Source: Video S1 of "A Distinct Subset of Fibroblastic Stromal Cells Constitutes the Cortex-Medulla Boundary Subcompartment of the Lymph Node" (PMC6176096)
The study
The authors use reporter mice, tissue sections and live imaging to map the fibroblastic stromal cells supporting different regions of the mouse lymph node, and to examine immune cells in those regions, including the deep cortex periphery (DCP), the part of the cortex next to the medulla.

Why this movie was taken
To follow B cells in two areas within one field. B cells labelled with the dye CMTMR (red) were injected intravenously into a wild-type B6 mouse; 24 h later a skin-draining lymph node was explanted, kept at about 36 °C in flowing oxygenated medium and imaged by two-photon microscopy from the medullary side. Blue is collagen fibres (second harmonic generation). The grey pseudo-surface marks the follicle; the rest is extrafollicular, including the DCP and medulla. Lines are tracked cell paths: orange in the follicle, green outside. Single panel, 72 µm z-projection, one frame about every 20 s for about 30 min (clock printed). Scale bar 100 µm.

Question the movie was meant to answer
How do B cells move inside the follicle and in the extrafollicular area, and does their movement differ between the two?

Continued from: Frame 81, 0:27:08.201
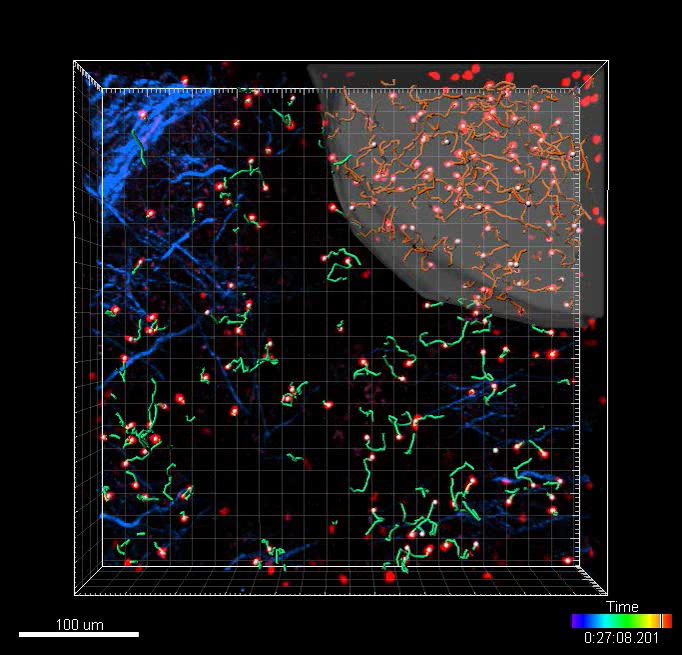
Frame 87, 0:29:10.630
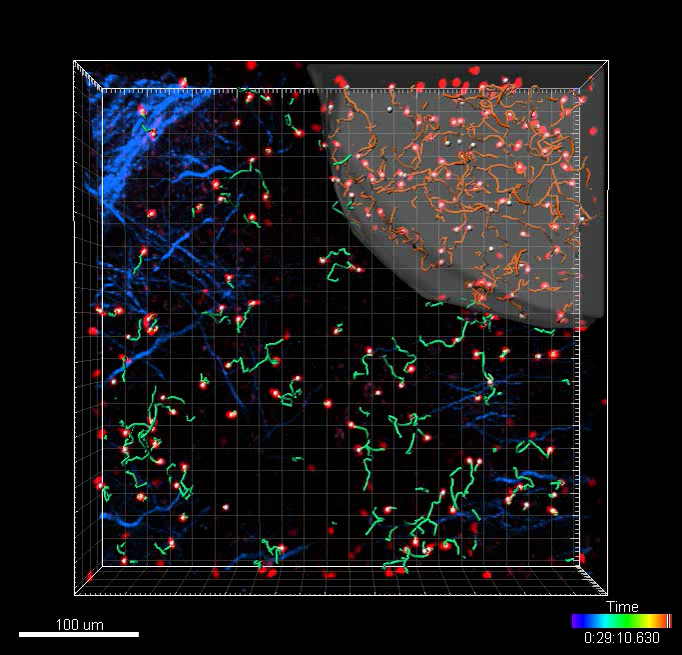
B cells approach the end of the half hour much as they began: follicular cells keep searching in all directions, while extrafollicular cells range from brisk crawling to arrest. In this interval the typical follicular cell was displaced about 10 µm and the typical extrafollicular one about 5 µm. Just below the follicle, a B cell crawled about 10 µm onto the route that another had used some six minutes earlier, as a shared stromal corridor would predict if both lay at the same depth. Deeper in the extrafollicular area others covered about 17 µm, and one within the thick collagen bundle about 13 µm. The bright rounded cell and several other isolated cells stayed fixed.

On the flank, the B cell that had crossed outward turned round and crawled about 24 µm back inside, and the one that had slipped out at the lower border returned about 16 µm; both paths resume in the follicular class. These departures were therefore brief excursions, which fits reversible retention by follicular cues, probably CXCL13. The lower-border group still circles its patch.

Motility itself does not separate the territories; the clearest contrast is the larger share of lingering or nearly immobile cells outside, about half moving less than 5 µm here against one in five inside. Sparser cues, adhesion or confinement could produce that mixture.

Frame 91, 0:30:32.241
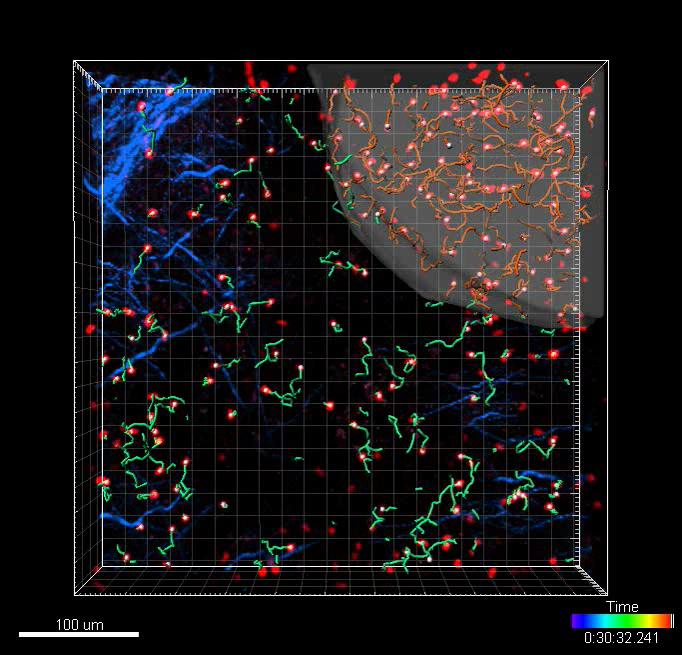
B cells outside the follicle are still switching states as the recording ends. Deep in the extrafollicular area, a cell that had been confined to a tiny knot broke out and crawled about 11 µm in 80 seconds, roughly 8 µm/min. At least for this cell, lingering was a reversible pause, probably from transient adhesion or loss of polarity, rather than death. The bright rounded cell and several other isolated cells have still not moved, so death stays possible for those.

Beside the thick collagen bundle, a B cell covered about 16 µm (some 12 µm/min), as fast as the brisk cells seen earlier. The cell below the follicle moved another 13 µm toward the border, still on the route an earlier cell had laid down, and one among the strands about 15 µm; neither visibly entered. Others moved away, so these approaches do not establish attraction. Follicular B cells keep meandering.

Over the whole recording the territories differ mainly in pausing. Projected speed averages about 7 µm/min in the follicle and 5.5 outside, but about one in five extrafollicular tracks stays below 3 µm/min against almost none inside. Without those slow tracks the outside mean rises to about 6 µm/min, so a modest speed difference remains among the movers.

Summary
Twenty-four hours after transfer, CMTMR-labelled B cells populate the follicle about three times as densely as the extrafollicular area in projection. From other work, CXCL13 acting through CXCR5 draws B cells into follicles, stromal networks guide their crawling, and S1P promotes exit; none of these is labelled here.

By 2 min, B cells were crawling in both territories in many directions, which argues against bulk drift. Follicular cells meandered throughout, with paths (about the last seven minutes of travel) constantly renewed. Outside, brisk cells (roughly 7–12 µm/min) moved beside loopers and nearly fixed cells. Some switched state: one steady traveller turned sharply at the thick collagen bundle (about 20 min), and a confined cell broke out near 30 min. Border cells approached, paused and reversed from about 7 min. From about 14 min several crossed the modelled edge in both directions, with their paths changing class: two neighbours moved in between 18 and 21 min and a flank cell near 26 min, while other cells slipped out and returned within minutes. Stromal guidance, adhesion, confinement and competing cues probably shape this mixture.

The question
Largely answered, in projection. B cells crawl actively in both places, without a shared heading, but follicular cells move more uniformly and somewhat faster: mean projected speed is about 7 µm/min inside, close to the 7.9 reported for follicular B cells elsewhere [PMC9627044], and about 5.5 outside. Over three minutes, about one in eight follicular cells is displaced less than 5 µm, against one in three outside. About a fifth of extrafollicular tracks (24 of 133) average below 3 µm/min, against 1 of 122 inside; without these the outside mean is about 6 µm/min. The difference therefore lies mainly in how often cells pause, with a smaller difference in speed among movers; path straightness is similar. Frames at 8:48, 16:57, 23:03 and 30:32 show this contrast. These are two-dimensional measures from one field, and one cell can contribute several tracks, so three-dimensional tracks are still needed.

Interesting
1. Several isolated extrafollicular B cells, including a bright, rounded one below the follicle, stayed nearly fixed, some for the whole 30 min. They could be adherent, trapped, engulfed by macrophages or dying. The immobility is clear, its cause is not. A viability dye, with macrophage and sinus labels, would separate these.

2. One B cell kept a smooth arc from about 13 to 19 min, then turned along the thick collagen bundle without slowing, and below the follicle one cell followed another's route about six minutes later (28–30 min). Both fit stromal corridors. I am fairly sure of the paths, but depth is unknown and a few cells are weak evidence for guidance. Imaging a fibroblastic stromal reporter and comparing routes with stromal branches would test it.

3. A small group inside the lower follicle border repeatedly circled one patch from about 11 min to the end, with displacement over three minutes about a third lower than elsewhere in the follicle. This might mark a local niche, such as antigen-presenting stroma or macrophages. I am moderately sure of the retracing, less sure the same cells stayed. Verified three-dimensional tracks with follicular dendritic cell and macrophage labels would test this.

